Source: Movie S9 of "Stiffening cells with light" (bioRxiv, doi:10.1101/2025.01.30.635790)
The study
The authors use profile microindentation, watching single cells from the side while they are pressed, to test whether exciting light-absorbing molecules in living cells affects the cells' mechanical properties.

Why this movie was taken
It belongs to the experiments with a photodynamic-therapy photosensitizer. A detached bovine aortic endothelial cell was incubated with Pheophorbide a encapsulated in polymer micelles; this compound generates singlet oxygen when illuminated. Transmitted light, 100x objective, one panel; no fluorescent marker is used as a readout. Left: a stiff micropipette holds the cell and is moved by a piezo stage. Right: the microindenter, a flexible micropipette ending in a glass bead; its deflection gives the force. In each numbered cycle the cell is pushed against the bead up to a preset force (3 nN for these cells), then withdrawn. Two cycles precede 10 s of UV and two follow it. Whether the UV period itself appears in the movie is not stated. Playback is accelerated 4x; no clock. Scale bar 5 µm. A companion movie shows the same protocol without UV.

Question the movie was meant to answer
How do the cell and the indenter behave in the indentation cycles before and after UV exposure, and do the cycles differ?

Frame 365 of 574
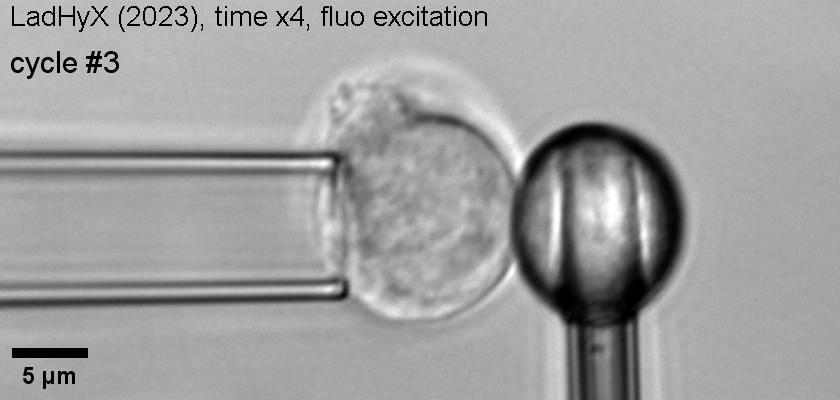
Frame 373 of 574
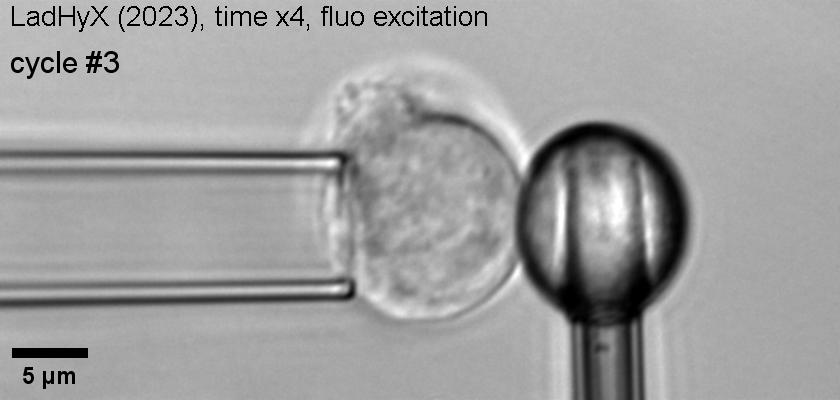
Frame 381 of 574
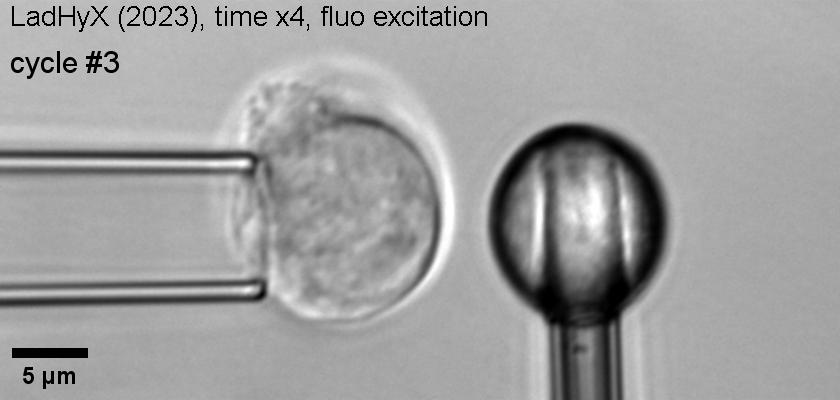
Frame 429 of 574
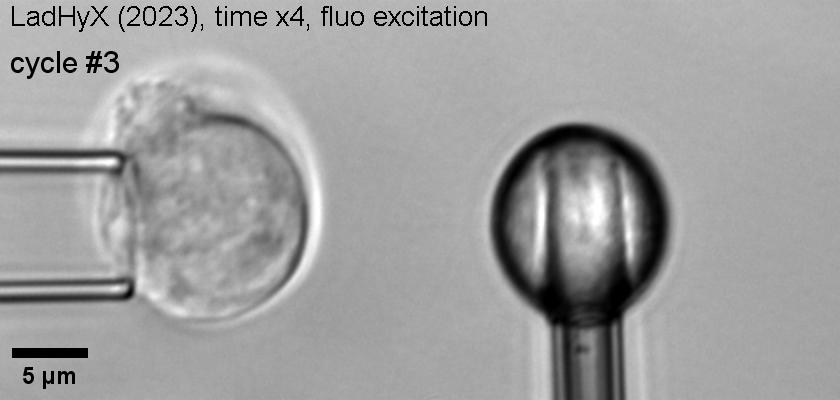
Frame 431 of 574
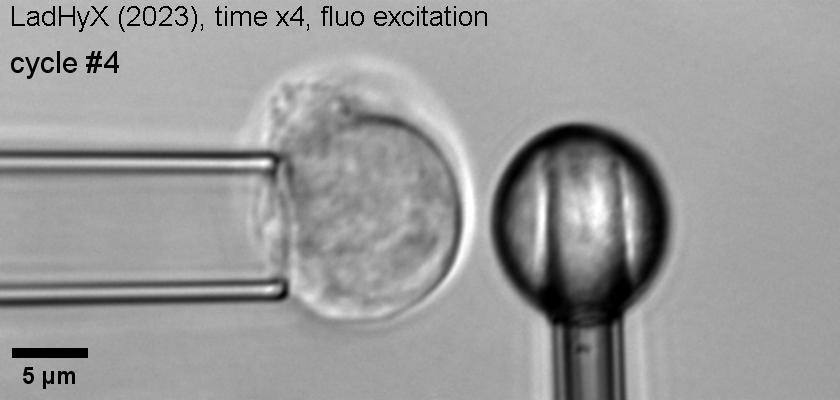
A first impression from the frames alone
The cell becomes stiffer after the scheduled UV while keeping its shape and fast elastic rebound. Seen: at equal bead deflection (about 1 µm) the notes give an indentation of about 0.8 and 0.7 µm in cycles 3 and 4, against 1.1 and 0.9 µm in cycles 1 and 2. The bead's share of late loading rises to nearly 70%, and the force limit is reached after less contact. The outline, resting length, granule pattern and rebound do not visibly change, and no new blebs form. Known: singlet oxygen oxidizes nearby lipids and proteins, and photodynamic damage is usually recognised by permeabilization, swelling or blebbing. Inference: a mechanical change may come before visible injury, as an early physical effect of photosensitizer excitation such as protein crosslinking or calcium- or Rho-driven contraction. UV causation is not shown, because apparent stiffness was already rising.

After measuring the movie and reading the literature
Light-treated cell stiffens, as the paper reports
One vessel-lining cell loaded with a light-activated drug gets harder to press over four presses without visibly changing shape, but with no jump at the scheduled ultraviolet exposure, and stiffening by light is the paper's own published result.

This movie holds one cell, so it cannot show what the UV did: no UV-only, quencher or contraction test exists for it, and no second movie of the same condition was released.

What is seen is sound. A detached endothelial cell carrying a photosensitizer was pressed four times against a bead. At 1 µm bead deflection the indentation falls 1.14, 0.92, 0.80, 0.70 µm, and a Hertz stiffness measure rises 0.83, 1.13, 1.37, 1.71, in 1 of 1 cell. Granules near the bead are displaced less in cycles 3-4, though equally in both. Resting radius changes by under 1%, the granule pattern correlates at 0.97 or better, and I saw no new blebs. Rebound could be judged only roughly.

The same pipeline finds a fivefold jump at cycle 3 in 2 of 2 DCFH-DA cells exposed to light, and no sustained rise in 2 of 2 unlit cells, one of them the no-UV Pheophorbide cell.

Several measurements go against a UV effect in this cell. Stiffness rises 36% before UV, 21% across it and 25% after it, so there is no jump. Unlit single cells vary by about 15-35% between cycles, as much as either later step. The first step is also confounded by a 0.7 µm vertical shift of pipette and cell. For a light effect: with fixed geometry the rise from cycle 2 to 4 is 52%, whereas unloaded unlit cells average 0% then 4%.

The photosensitizer's role is weaker still. UV alone stiffens these cells 1.43-fold and empty micelles plus UV 1.45-fold, against 1.6-fold for encapsulated Pheophorbide. This cell's ratio, 1.57, is compatible with all three. Free Pheophorbide plus UV gives 4.1-fold, a stronger case than this movie.

The finding is the paper's stated conclusion, plotted in Fig 7C, and crosslinking by reactive oxygen is the authors' proposal. Actin inhibitors did not prevent stiffening in DCFH-DA cells; that was not tested for Pheophorbide in what I read. The idea that mechanics changes before visible injury has precedents: AFM stiffening after talaporphyrin treatment before most cells bleb (PMC9655257) and loss of traction within seconds without shape change (PMC4686977). In liver endothelial cells dye excitation softens instead (PMC12781066).

One unreported hint, stronger bead drag on withdrawal in both post-UV cycles, is weakened by a similar drag in cycle 1 and stays a lead from one cell.

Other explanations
1. UV alone. BAECs without dye stiffen 1.43x against 1.06 unlit (Fig 4F); empty micelles plus UV 1.45x (Fig 7C). One cell at 1.57 cannot be told from these. About 0.3 as main cause.
2. Repeated-indentation or micelle-related stiffening, plus cycle-to-cycle variation. For: +36% before UV; loaded unlit cells have a published ratio of 1.2; single-cell scatter. Against: S8 does not rise, and published rest controls (no Pheophorbide) level off at cycle 3. About 0.3 as main cause.
3. Contact geometry. The 0.7 µm shift affects cycle 1 versus 2 only; it cannot explain cycles 2-4. About 0.05.
4. Mechanism, contraction versus crosslinking: untested here. Latrunculin plus cytochalasin did not prevent stiffening in DCFH-DA BAECs (Fig 5C), which argues against an actin-based cause for that dye only.

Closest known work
Nearest: the source preprint (opened by passages and figures): same experiment and result. Nothing in the stiffening itself is left as new; only an untested note on shape and bead pull-off in one cell.
PMC9655257 (opened): AFM on RGK1 cells after talaporphyrin PDT; modulus at the cell body/edge 1.19x after 1 min light, and 1.85x in the group given 4 min more, with most cells not blebbing for 15 min. Same: early stiffening before blebbing. Differs: adherent cancer cells, minutes, attributed to RhoA/ROCK stress fibres.
PMC4686977 (opened): illumination relaxes fibroblast traction within 2 s, no morphological change for 15-30 min. Same: mechanics before morphology. Differs: relaxation, no photosensitizer.
PMC12781066 (opened): liver endothelial cells soften after dye excitation; opposite sign.
PMC4746699 and PMC7072360: search listing only, not opened.

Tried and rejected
First tracking with a 6 px vertical window lost the pipette after cycle 1; redone with 16 px, revealing the vertical shift. A single-row dark-edge measure jumped between edge and bead; replaced by radial edge fits. A free Hertz exponent drifted, so fixed-deflection indentation is reported as well. S8 cycle 1 has a frame jump at 48, so is weak; S8 bootstrap errors printed as zero and are not used. In S4 cycle 4 the pipette corner was lost (17 of 79 points) and is ignored. No UV flash: background stays about 151-158.

